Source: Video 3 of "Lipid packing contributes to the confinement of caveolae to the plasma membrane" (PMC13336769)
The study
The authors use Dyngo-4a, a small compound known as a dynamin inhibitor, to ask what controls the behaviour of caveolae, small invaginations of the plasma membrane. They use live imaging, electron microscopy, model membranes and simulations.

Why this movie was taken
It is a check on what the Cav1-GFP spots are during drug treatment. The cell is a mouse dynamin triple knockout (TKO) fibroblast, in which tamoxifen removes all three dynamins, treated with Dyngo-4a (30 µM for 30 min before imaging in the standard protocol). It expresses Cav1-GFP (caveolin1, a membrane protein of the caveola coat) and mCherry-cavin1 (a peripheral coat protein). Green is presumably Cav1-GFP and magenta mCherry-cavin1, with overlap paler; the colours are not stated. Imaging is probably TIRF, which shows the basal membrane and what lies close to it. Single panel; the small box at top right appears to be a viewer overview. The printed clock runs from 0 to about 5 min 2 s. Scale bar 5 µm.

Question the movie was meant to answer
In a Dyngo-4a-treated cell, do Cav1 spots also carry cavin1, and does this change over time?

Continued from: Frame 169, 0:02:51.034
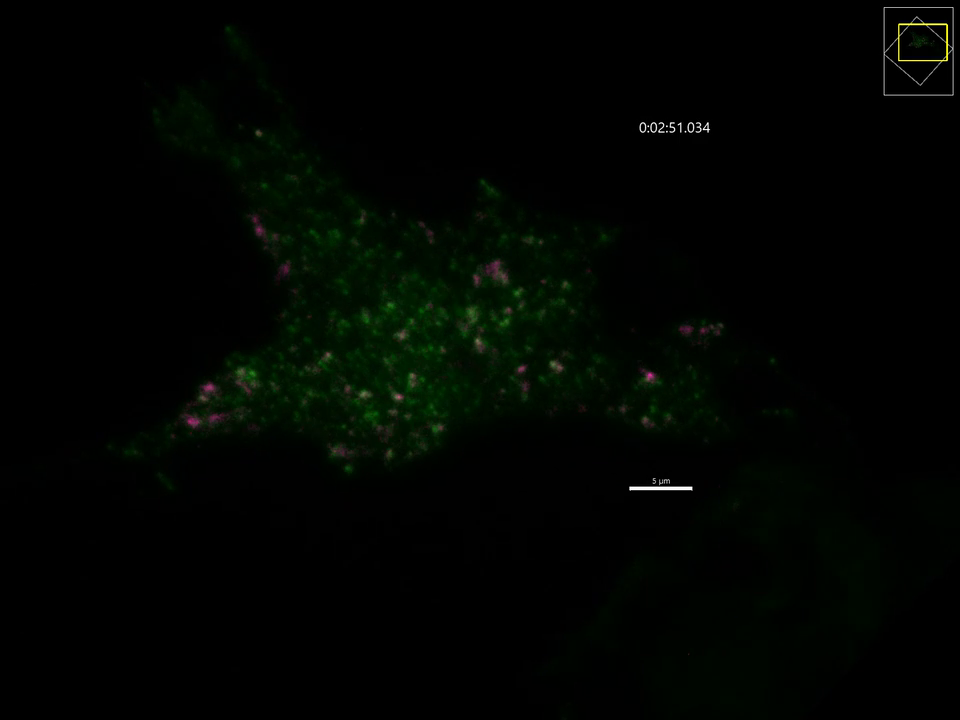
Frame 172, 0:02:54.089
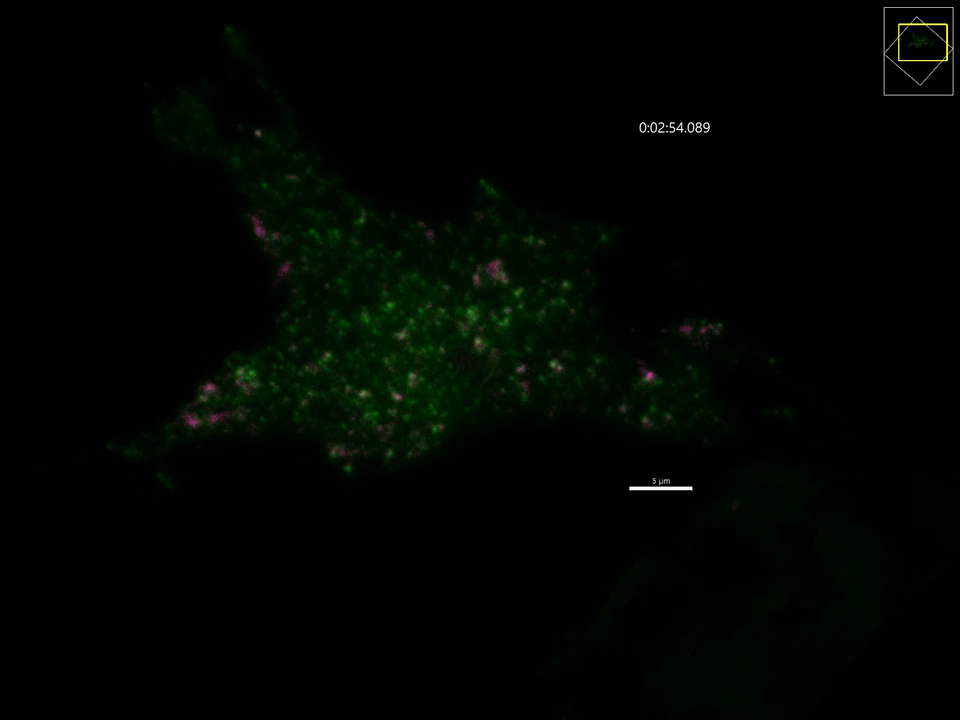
The cavin1-bearing caveolae did not visibly change over these three seconds. The patches along the upper-left edge, the upper-central cluster, the cavin1 streak in the left protrusion, the right-edge groups and the compact mixed spots in the body keep their places, with no clear departure, fusion or coat loss.

Cav1 recovers by about 5% across the cell while cavin1 is almost unchanged, so sites that looked richer in cavin1 in the last note swing back toward Cav1 without moving. The apparent enrichment came from a Cav1 dip and not from cavin1 arriving, and the matching shift at many sites points to a detection change.

Many Cav1 spots still lack detectable cavin1. Nearly all of them sit at the same sites in both images, so even the dim Cav1 spots are not diffusing freely across the membrane on this timescale.

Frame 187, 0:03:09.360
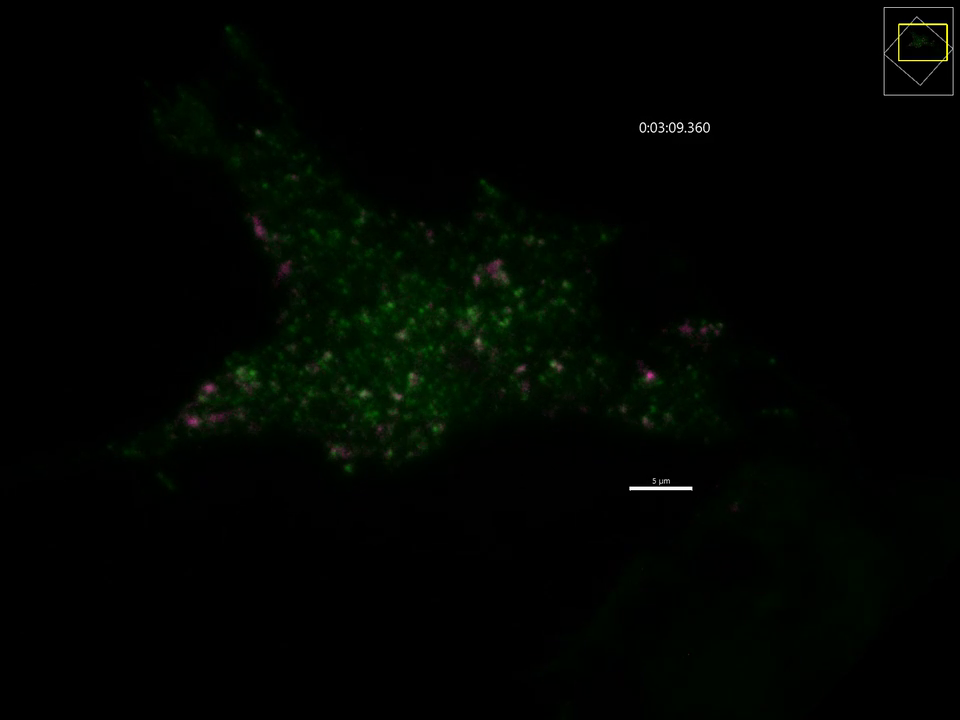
The cavin1-bearing caveolae did not visibly change over these 15 seconds, and their coats have now held past three minutes. The upper-left edge patches, the upper-central cluster, the left-protrusion streak, the right-edge groups and most compact mixed spots in the body keep their places, with no clear departure, fusion or coat loss.

The most cavin1-rich sites, such as the bright spot in the right part of the cell, also stay cavin1-dominant rather than drifting toward the mixed state. In cells without caveolin1, cavin1 on its own is diffuse (PMC7875971), so these lasting patches probably contain caveolin too, perhaps largely untagged endogenous protein.

Cav1 ends slightly dimmer across the body, and the spot in the upper protrusion is fainter in both proteins but still in place. Bleaching or a small focus change explains this better than disassembly. Many Cav1 spots still lack detectable cavin1, and the faint spot that appeared in the lower left body at 2:36 is still there.

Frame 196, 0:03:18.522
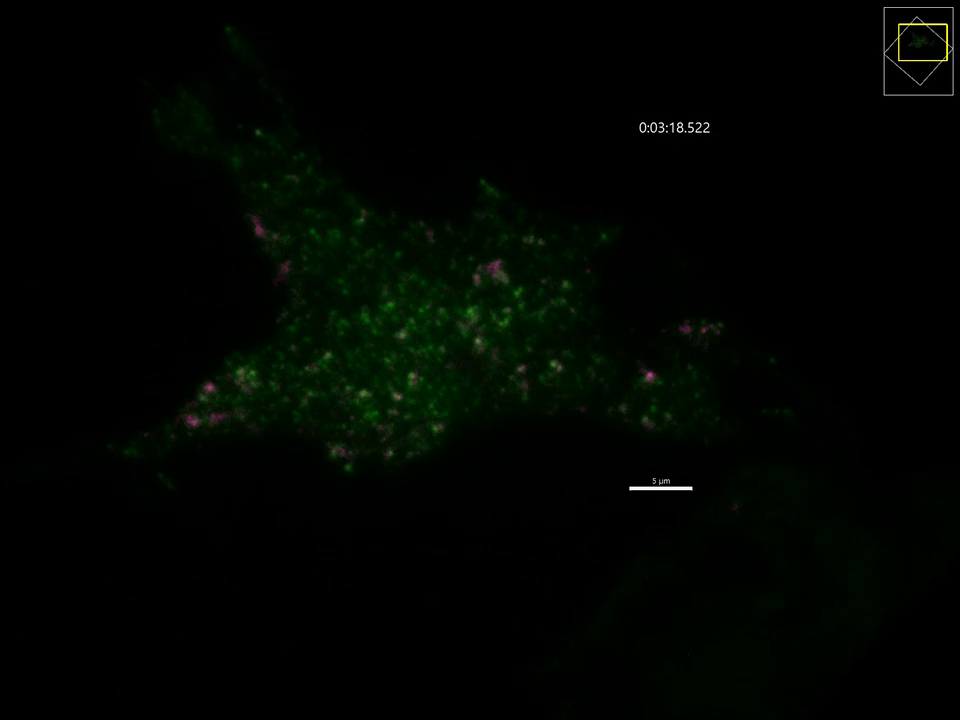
The established cavin1-bearing caveolae did not visibly change over these nine seconds. The upper-left edge patches, the upper-central cluster, the left-protrusion streak, the right-edge groups and the compact mixed spots in the body keep their places, with no clear departure, fusion or lasting coat loss.

A faint cavin1 spot appears at 3:15 in the outer part of the left protrusion, where little Cav1 is visible, and is still there at 3:18. It may be a small caveola containing mostly untagged caveolin.

Several spots, including the one in the upper protrusion, look rich in cavin1 at 3:12 and 3:15, and then cavin1 drops by about 14% on spots across the cell at 3:18 while Cav1 rises slightly. The upper-protrusion spot is still there, so its fading in the last note was not disassembly. Separate coats would be unlikely to release cavin1 together within three seconds, so a detection change is the likelier cause.

Many Cav1 spots still lack detectable cavin1, so the coated and apparently uncoated sites still coexist.

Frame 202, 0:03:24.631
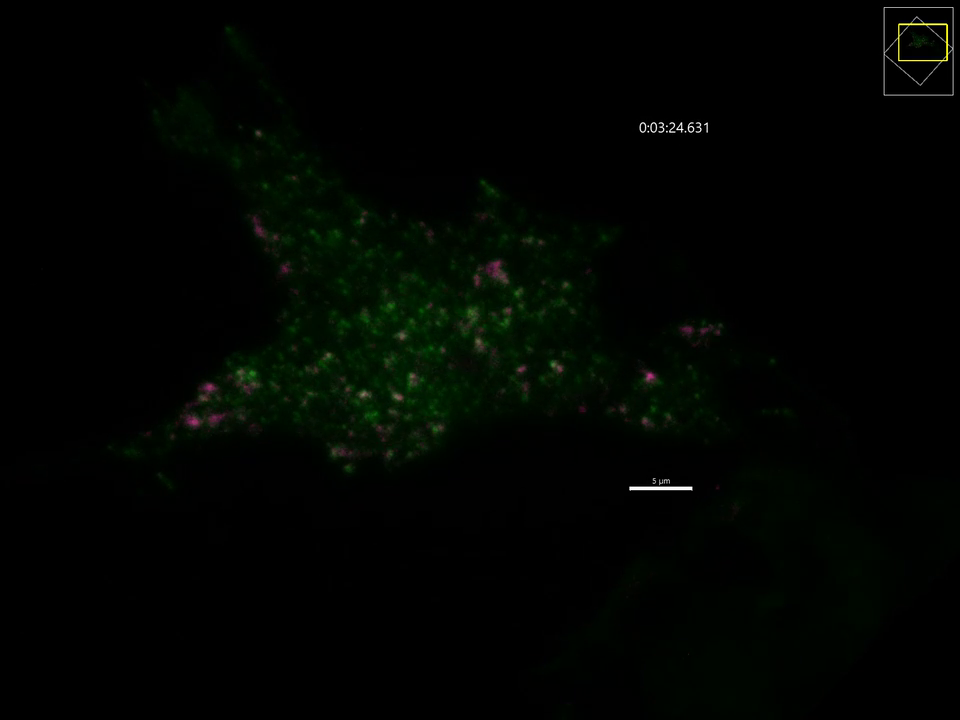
The cavin1-bearing caveolae did not visibly change over these six seconds beyond their usual flicker. The upper-central cluster, the left-protrusion patches, the right-edge groups and the compact mixed spots in the body keep their places, with no clear departure, fusion or coat loss. The faint cavin1 spot that appeared in the outer left protrusion at 3:15 is still present.

The lower of the two upper-left edge patches narrows from an elongated patch to a compact spot without leaving its site. Caveolae regrouping or losing cavin1 at one end could do this, but the faint end was near the detection limit, so noise is as likely, and later images must show whether it lasts.

Cav1 dims by about 6% while cavin1 rises by about 15% on spots across the cell, so several sites, including the left-protrusion patches and a small spot on the lower edge, look richer in cavin1. Because the shift is shared by most sites, a detection change explains it better than coat recruitment. Many Cav1 spots still lack detectable cavin1.

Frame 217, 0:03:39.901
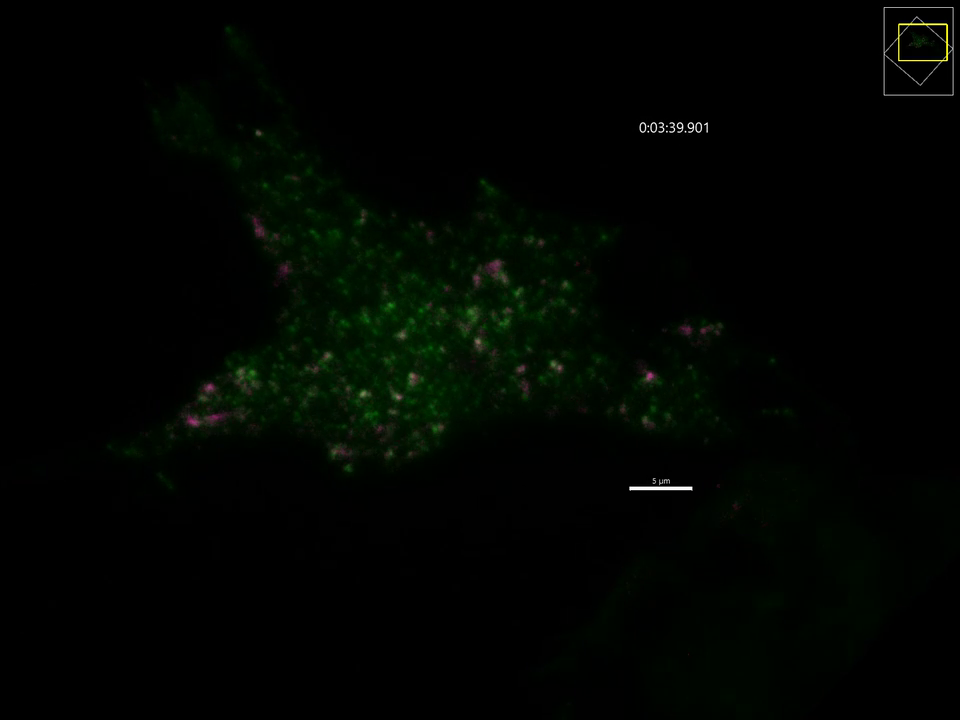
The cavin1-bearing caveolae stay confined and coated over these 15 seconds. The upper-central cluster, the right-edge groups and most compact mixed spots in the body keep their places, with no clear departure or coat loss.

The lower of the two upper-left edge patches is elongated again within three seconds, and after another brief fade it ends elongated, so its narrowing in my last note was flicker rather than lasting regrouping or cavin1 loss. The small spot on the lower edge that had looked richer in cavin1 is now barely detectable, so that gain did not last either.

In the left protrusion, the two lower cavin1 patches join into one continuous streak in the last two images. Caveolae shifting closer within a confined group could do this, but both ends stay put and a streak lay here earlier, so fluctuating signal from caveolae between them is as likely as fusion.

Two small sites brighten. A spot in the lower left body rises in Cav1 and cavin1 from 3:31 and flickers. In the upper left body, Cav1 roughly doubles at 3:37 with almost no cavin1, and stays up, as an uncoated caveolin carrier or weakly labelled caveola would on reaching the basal membrane.

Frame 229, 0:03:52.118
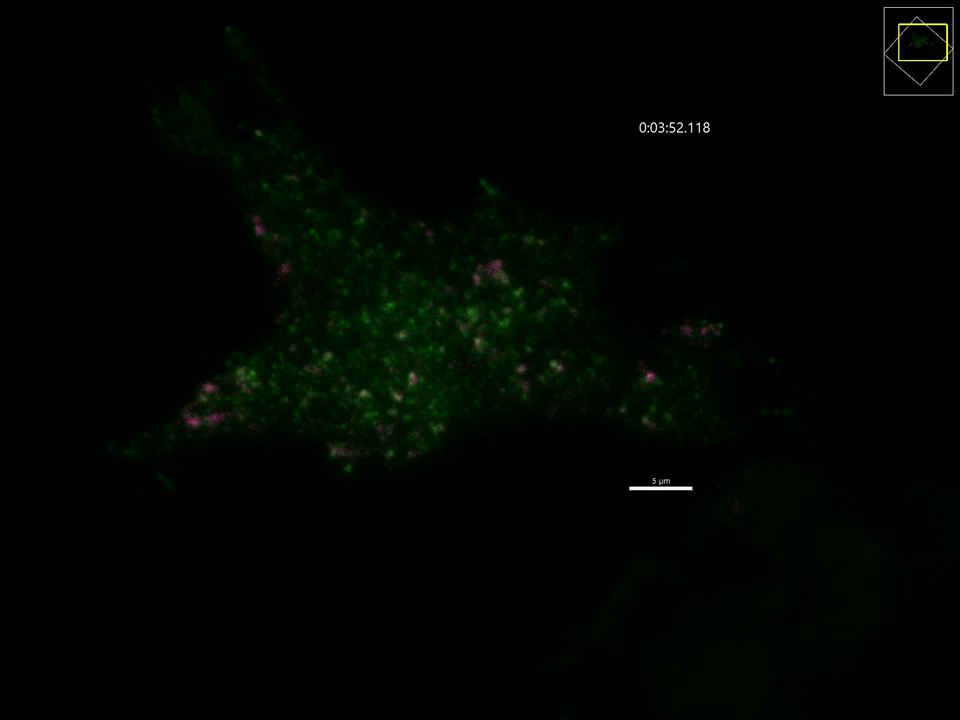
The cavin1-bearing caveolae stay confined and coated over these 12 seconds. The upper-left edge patches, the upper-central cluster, the right-edge groups and nearly all compact mixed spots in the body keep their places, with no clear departure, fusion or coat loss.

In the left part of the body, a dim site gains both proteins at 3:43, with Cav1 up by nearly half and cavin1 about threefold, and holds them to 3:52. One or a few coated caveolae reaching the basal membrane would explain the joint rise better than cavin1 binding to caveolin already there.

In the left protrusion, the lower cavin1 streak again resolves into two adjoining patches whose ends have not moved. The joining in my last note was therefore probably not fusion, but fluctuating signal from caveolae lying between two anchored groups. Similarly, the upper of the two upper-left edge patches ends shorter, but its brightest part stays at the same site, so local coat loss is not established.

Cavin1 ends dimmer across the cell, by nearly a fifth on typical spots, and Cav1 also dims a little. A detection change with some bleaching would explain this shared decline better than simultaneous disassembly. Many Cav1 spots still lack detectable cavin1.

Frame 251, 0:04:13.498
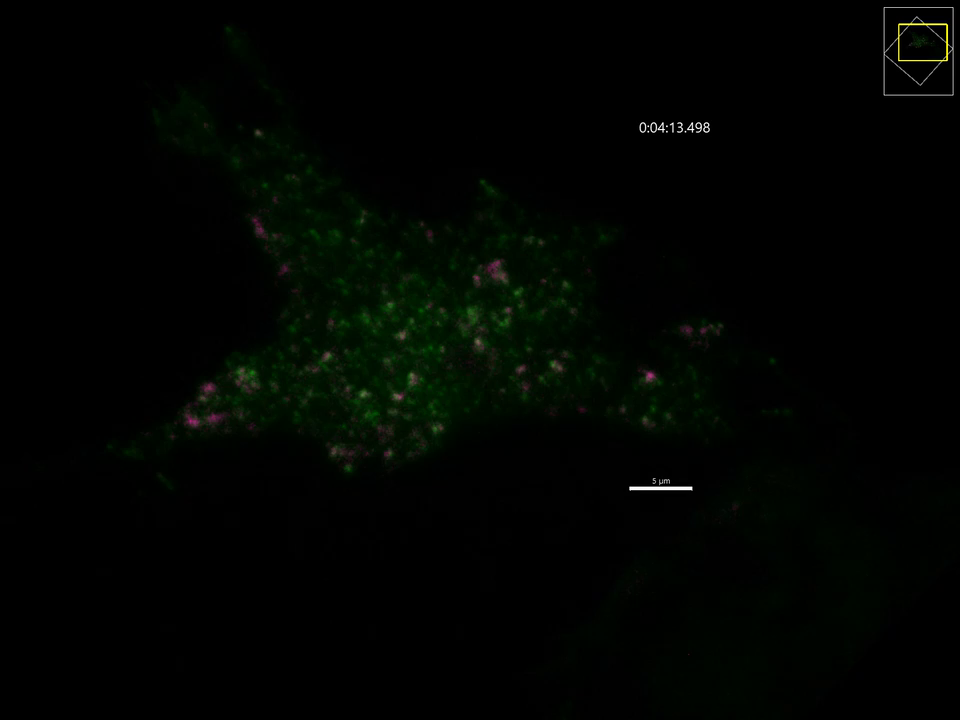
Most cavin1-bearing caveolae stay confined and coated past four minutes, but several small coated spots newly appear between 3:58 and 4:07. They lie in the rounded upper-left protrusion, the upper left body just above the edge patches, the upper right body, the lower left body, and beside a bright pair in the lower right body. Each gains cavin1 within a step or two and is still there at 4:13. In the lower left body Cav1 nearly doubles with it, and elsewhere Cav1 rises less. Cavin1 and Cav1 rising together suggests coated caveolae or vesicles reaching the basal membrane, though a slight change in depth could also bring them into view. Cavin1 is up only about 7% on typical spots, too little to create them.

The upper-central cluster, the left-protrusion patches and the right-edge groups keep their places. The upper of the two upper-left edge patches is elongated again, so its shortening in my last note was not lasting coat loss.

Another small cavin1-rich spot appears at 3:58, beside the upper-central cluster toward the right side of the body, and is gone by 4:01. One image cannot separate a passing vesicle from noise. Many Cav1 spots still lack detectable cavin1.

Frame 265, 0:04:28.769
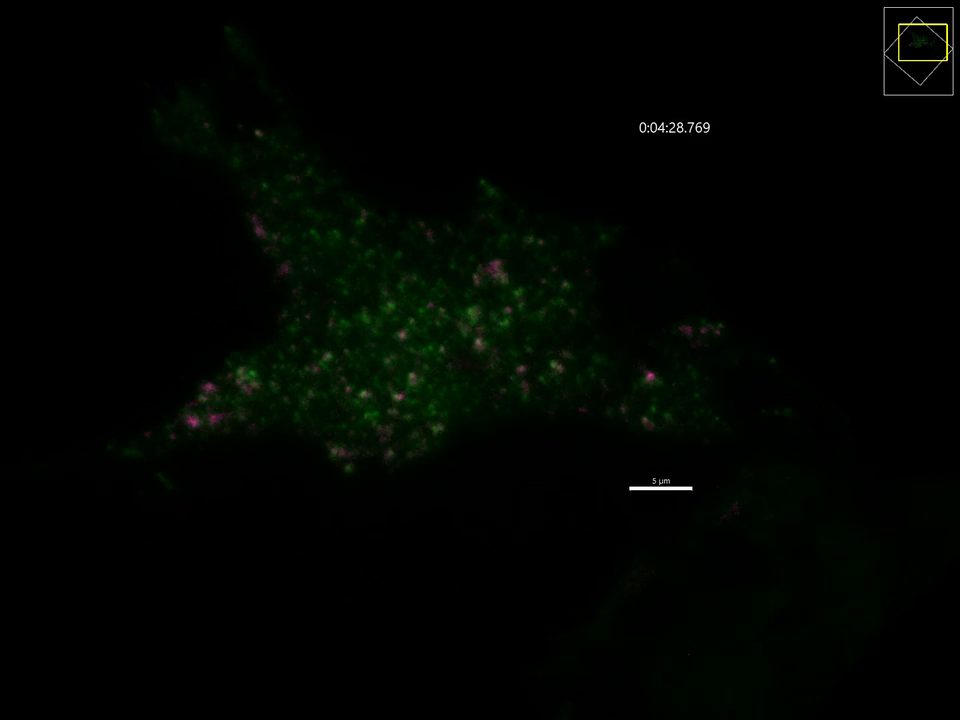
The cavin1-bearing caveolae did not visibly change over these 15 seconds beyond their usual flicker, so their coats still look assembled and confined near the basal membrane almost four and a half minutes into the movie. The upper-left edge patches, the upper-central cluster, the two adjoining left-protrusion patches, the right-edge groups and most compact mixed spots in the body keep their places, with no clear departure, fusion or coat loss.

The small coated spots that appeared around four minutes are still at the sites where they arrived, including those in the rounded upper-left protrusion, the upper left body and the lower left body. Having come into view, they do not roam, which suggests that arriving caveolae are held at the basal membrane like the older ones.

On the lower edge, one faint cavin1 spot is detectable at the start and end of the interval, while a fainter one beside it is gone by the end. The first may be a small, weakly labelled caveola at a fixed site, but the second was too close to the detection limit for its loss to show disassembly or departure.

Many Cav1 spots still lack detectable cavin1, so Cav1 alone does not identify a coated caveola here.

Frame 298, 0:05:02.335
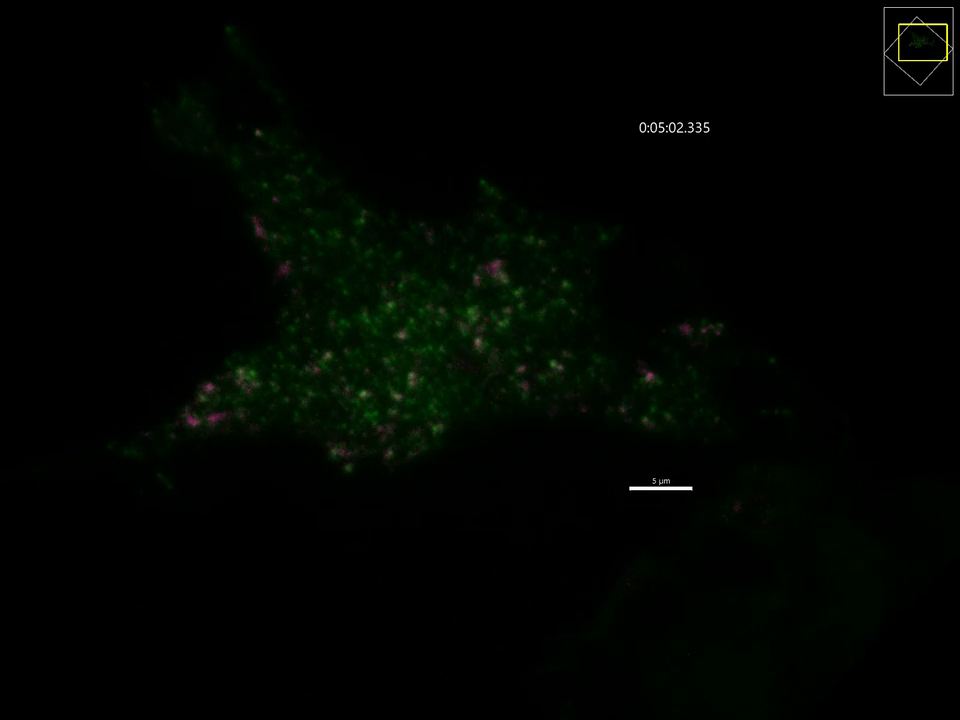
The cavin1-bearing caveolae remain largely confined and coated to the end of the movie, just past five minutes. The upper-left edge patches, the upper-central cluster, the left-protrusion patches and most compact mixed spots keep their places.

A few small coated structures still come and go. The spot that arrived in the rounded upper-left protrusion at 4:01 vanishes between 4:29 and 4:32, in both proteins at once, as a departing vesicle would. A new cavin1 spot appears in the lower left body at 4:32 and stays, and a mixed spot shows nearby from 4:38 to about 4:53.

The bright, cavin1-rich site in the right part of the cell loses about a fifth of its cavin1 in a single step at 4:47 and stays lower to the end, while its Cav1 is unchanged. It therefore looks more mixed. A site in the lower body drops about half its cavin1 at the same time, also keeping its Cav1. Partial coat loss, or departure of caveolae carrying mostly untagged caveolin, could do this.

Overall, coated and apparently uncoated Cav1 sites are both held in place without dynamin. Visible cavin1 gains are few, and mostly new coated spots rather than existing Cav1 spots acquiring coats.

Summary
This fibroblast carries caveolin1 as membrane-embedded scaffolds, and cavin1, a peripheral protein, visibly coats a large subset of them; those sites are probably caveolae, single or grouped. From 0:00, already in Dyngo-4a, almost everything is held in place. About three quarters of the Cav1 spots seen at the start are still within 0.25 µm of a Cav1 spot four and a half minutes later, against about 10% by chance, and most dim Cav1 spots with little cavin1 stay too. A few small coated structures come and go: an extra lobe beside the bright right-hand site from 1:32 to 1:47, a lasting spot on the left of the body from 1:44, and five new spots between 3:58 and 4:07, one of which leaves by 4:32. Cavin1 and often Cav1 rise together, which suggests caveolae or vesicles reaching the basal membrane rather than coats loading onto bare caveolin. At 4:47 the bright right-hand site loses about a fifth of its cavin1 in one step, with Cav1 unchanged. Ratio swings shared across the cell, such as those at 0:21, 2:42 and 3:18, are probably detection changes. Over the movie cavin1 fades by about 28% and Cav1 by about 10%, probably mostly bleaching.

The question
Yes for many spots, and the overlap is stable. About 45% of Cav1 spots sit on a distinct cavin1 spot, against about 4% by chance; nearly all of the brightest fifth carry cavin1, and about 80% of cavin1 spots have a Cav1 spot within about 0.3 µm. These fractions barely change from the first minute to the last. The dimmer Cav1 spots without a clear partner could hold too little tagged cavin1 to pass the display threshold, so 45% is a lower limit. Untagged cavin1, crowding and presumed marker colours remain limits. The paper's Cav1-only movies supply the comparison: in the DMSO-treated TKO cell only about a quarter of the spots still match after one minute and the match is near chance by four and a half, whereas the Dyngo-4a-treated TKO cell is as still as this one. With one cell each, this supports Dyngo-4a immobilising caveolae, coats included, by a route that does not need dynamin.

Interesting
1. Cavin1 is higher relative to Cav1 in the outer 1 µm of the cell than in the interior, by about 1.7 times. This is mainly because Cav1 falls toward the edge, while cavin1 per area is similar, although some bright cavin1 patches do lie there. Lower Cav1-GFP against more untagged caveolin, or edge tension and adhesion, could explain it. Staining endogenous Cav1 and cavin1 with correlative electron microscopy would test it.

2. Short Cav1-positive streaks persist just beyond the cell body at the lower left and far right from 0:00 to 5:02, with at most weak cavin1. They could be retraction fibres or membrane left behind. I am fairly sure they persist, but not what they are. A membrane dye and electron microscopy would identify them.

3. Several small coated spots arrive within ten seconds around four minutes and then stay at their sites. I am fairly sure they appear, but arrival, a depth change and local assembly cannot be separated. If carriers still reach the membrane and are then held, Dyngo-4a may restrain caveolae at the membrane more than it blocks delivery. Faster imaging with a membrane depth marker, with and without the drug, would test this.

